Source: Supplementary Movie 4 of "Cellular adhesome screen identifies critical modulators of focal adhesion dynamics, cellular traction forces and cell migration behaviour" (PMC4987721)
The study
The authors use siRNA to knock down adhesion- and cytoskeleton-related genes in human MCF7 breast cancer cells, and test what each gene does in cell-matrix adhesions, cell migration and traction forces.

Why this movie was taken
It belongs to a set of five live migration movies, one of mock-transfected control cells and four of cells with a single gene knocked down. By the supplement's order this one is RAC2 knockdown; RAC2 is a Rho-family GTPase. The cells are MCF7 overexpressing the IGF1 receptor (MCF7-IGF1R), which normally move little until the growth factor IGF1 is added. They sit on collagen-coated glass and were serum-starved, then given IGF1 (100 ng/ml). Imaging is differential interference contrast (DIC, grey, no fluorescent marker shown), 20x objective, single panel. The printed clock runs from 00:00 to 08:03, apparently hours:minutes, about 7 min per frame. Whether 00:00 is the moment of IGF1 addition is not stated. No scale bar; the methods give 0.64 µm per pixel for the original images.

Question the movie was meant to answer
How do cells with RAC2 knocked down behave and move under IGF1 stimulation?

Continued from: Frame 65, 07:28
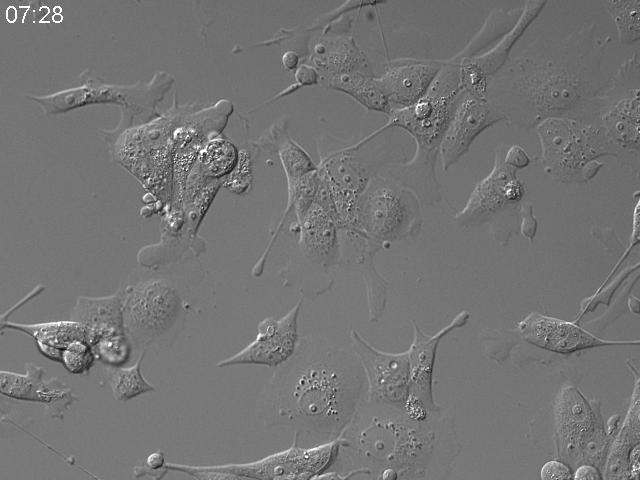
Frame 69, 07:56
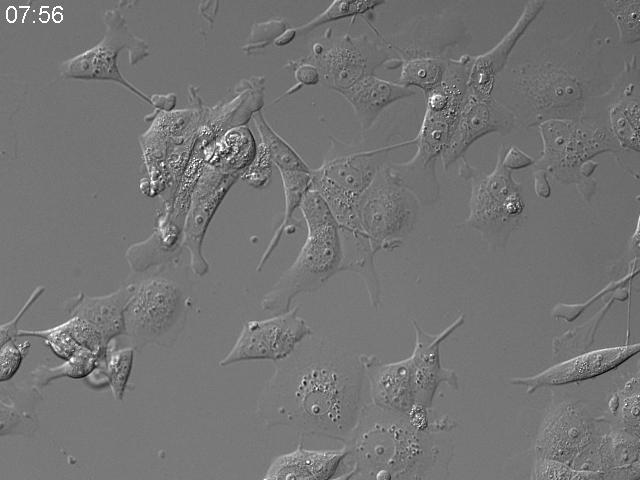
Several motile cells now commit to a single front. The central cluster's lower cell elongates from 07:35 as it spreads a broad, very thin lamella away from its neighbours. From 07:42 the sheet gains little ground and narrows into one blunt process by 07:56, its body stretching after it but still attached. Actin assembly and adhesion are thus concentrated on one front despite RAC2 knockdown. The isolated cell it approaches raises two small fronts at 07:35, has withdrawn them to a stub by 07:49, and ruffles on its other side by 07:56.

The upper-left spindle draws its body outward by 07:42 and opens a fan, leaving a taut tether to the cluster, so my suggestion that it was rejoining looks wrong. That cluster's smooth lobe swells until 07:49, then flattens into a protrusion with a ruffled tip by 07:56, favouring actin-driven protrusion over continued pressure-driven swelling. Meanwhile, the central cluster's upper process reaches the lobe's side by 07:42 and tightens, perhaps re-anchored by contact.

In the right-hand cluster, at the field's lower edge, a daughter is still a refractile dome at 07:42 but lower by 07:49, and flat, granular tissue occupies the place by 07:56, consistent with rapid respreading as adhesions reform after division.

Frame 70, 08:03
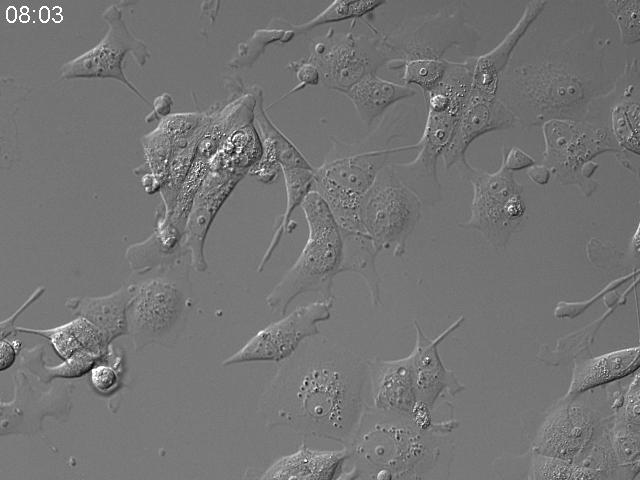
The population ends the movie as it has behaved throughout, making and breaking single fronts within minutes. The isolated cell beneath the central cluster elongates and pushes a ruffled front up toward the cluster's lower cell. That cell's narrowed process gains no ground, and its edge bows inward between anchored points, so contraction now balances its advance. The long spindle at the right edge loses its pointed leftward end within one interval and is left blunt, another fast release.

In the lower-left group, the small wedge-shaped cell is replaced by a refractile sphere beside granular remnants. It probably rounded up, through mitotic entry or detachment, although the blurred body beside it could have come into focus instead.

Over eight hours, RAC2-knockdown cells still protrude, contract and divide, presumably supported by RAC1 or residual RAC2: in Rac-deficient fibroblasts, adding back any one Rac restores lamellipodia (PMC3817791). Tethered rears and short-lived fronts also occur in the mock control, so they are not signs of RAC2 loss. What differs is that more control cells become spindles and fewer stay put, but one field of each cannot show that RAC2 is the cause.

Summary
MCF7 cells crawl by coupling actin-driven protrusion, collagen adhesion and myosin contraction, then releasing the rear. Here these steps worked individually but were often poorly coordinated. At 00:00 most cells were broad and weakly polarised. By 00:56 some had pushed out fans while their bodies lagged on taut stalks. Some rears then let go within single 7-min intervals (02:06–02:13, 02:27–02:34), whereas new fronts took roughly 14–30 min to build. That asymmetry fits abrupt adhesion failure under tension against gradual actin assembly and adhesion. One stalk never released: the left-hand cluster's front was drawn off as a piece without a visible nucleus, joined by a thread (01:31–03:37).

Loss of one anchor often redirected a cell (02:55–03:09, 06:25–06:39), but at 06:53 a new front opened before the old one was lost. Tethered cells could recoil and lose their gains (04:40–04:47). Contacts also formed: the separate upper-left cells and clump at 05:08 made one cluster by 06:25. Two rounded cells probably divided at 03:51–03:58; a third rounded by 05:22, cleaved by 07:07 and had probably respread by 07:56. Protrusion and contraction continued to 08:03.

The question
The movie answers partly. RAC2-knockdown cells in IGF1 medium are dynamic: a subset polarises, extends lamellae and sometimes moves its body (01:45–02:20, 02:55–03:09), while broad cells largely remain in place (compare 00:00 with 08:03). So depleting RAC2 does not abolish protrusion, contraction, rear release or division, perhaps because RAC1 or residual RAC2 suffices.

The mock-control movie starts from a similar spread state and polarises over the same first hour, so the burst and the tethered, branched shapes are not effects of RAC2 loss. The control response looks stronger: most of its cells are polarised or spindle-shaped by 00:56–01:24. About 30% of cell-texture patches here are still recognisable in place 28 min later, against 16% in the control and 39–68% in the other three knockdowns. This fits partly reduced motility, milder than with the other knockdowns. It is not proof: each condition is one field, density and focus differ, and knockdown is not shown. Speed and persistence need cell tracking across replicates. The shared onset suggests IGF1 was added near 00:00, but this is unstated.

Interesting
Motile and stationary cells coexist. The vesicle-rich cell below the central cluster and the lower-left pair hardly move between 00:00 and 08:03. I am confident of the difference, not its cause: uneven knockdown, IGF1R level or senescence are possible. Single-cell RAC2 and IGF1R staining after tracking, plus a senescence marker, would test this.

Small bodies without visible nuclei move or persist apart from cells: the left cluster's former front (03:16–03:37), the teardrop whose thread is lost around 07:00, and a flat sheet that crawls away from the clump (06:25–07:07). They may be cytoplasts torn off by failed rear release, implying that local actin and adhesion can sustain movement. Similar pieces occur in the mock control, so RAC2 loss is not needed. Confidence is moderate, because thin tethers may escape DIC. Membrane and DNA labels, with photobleaching for continuity, would decide.

The right-hand cell took about 1 h 45 min from rounding to cleavage (05:22–07:07), and the central one about 1 h (02:55–03:58). Three control cells took about 50 min, 50 min and 1 h 45 min, so nothing here points to a mitotic delay from RAC2 loss. Labelled histone imaging of many control, knockdown and RAC2-rescued cells would settle it.

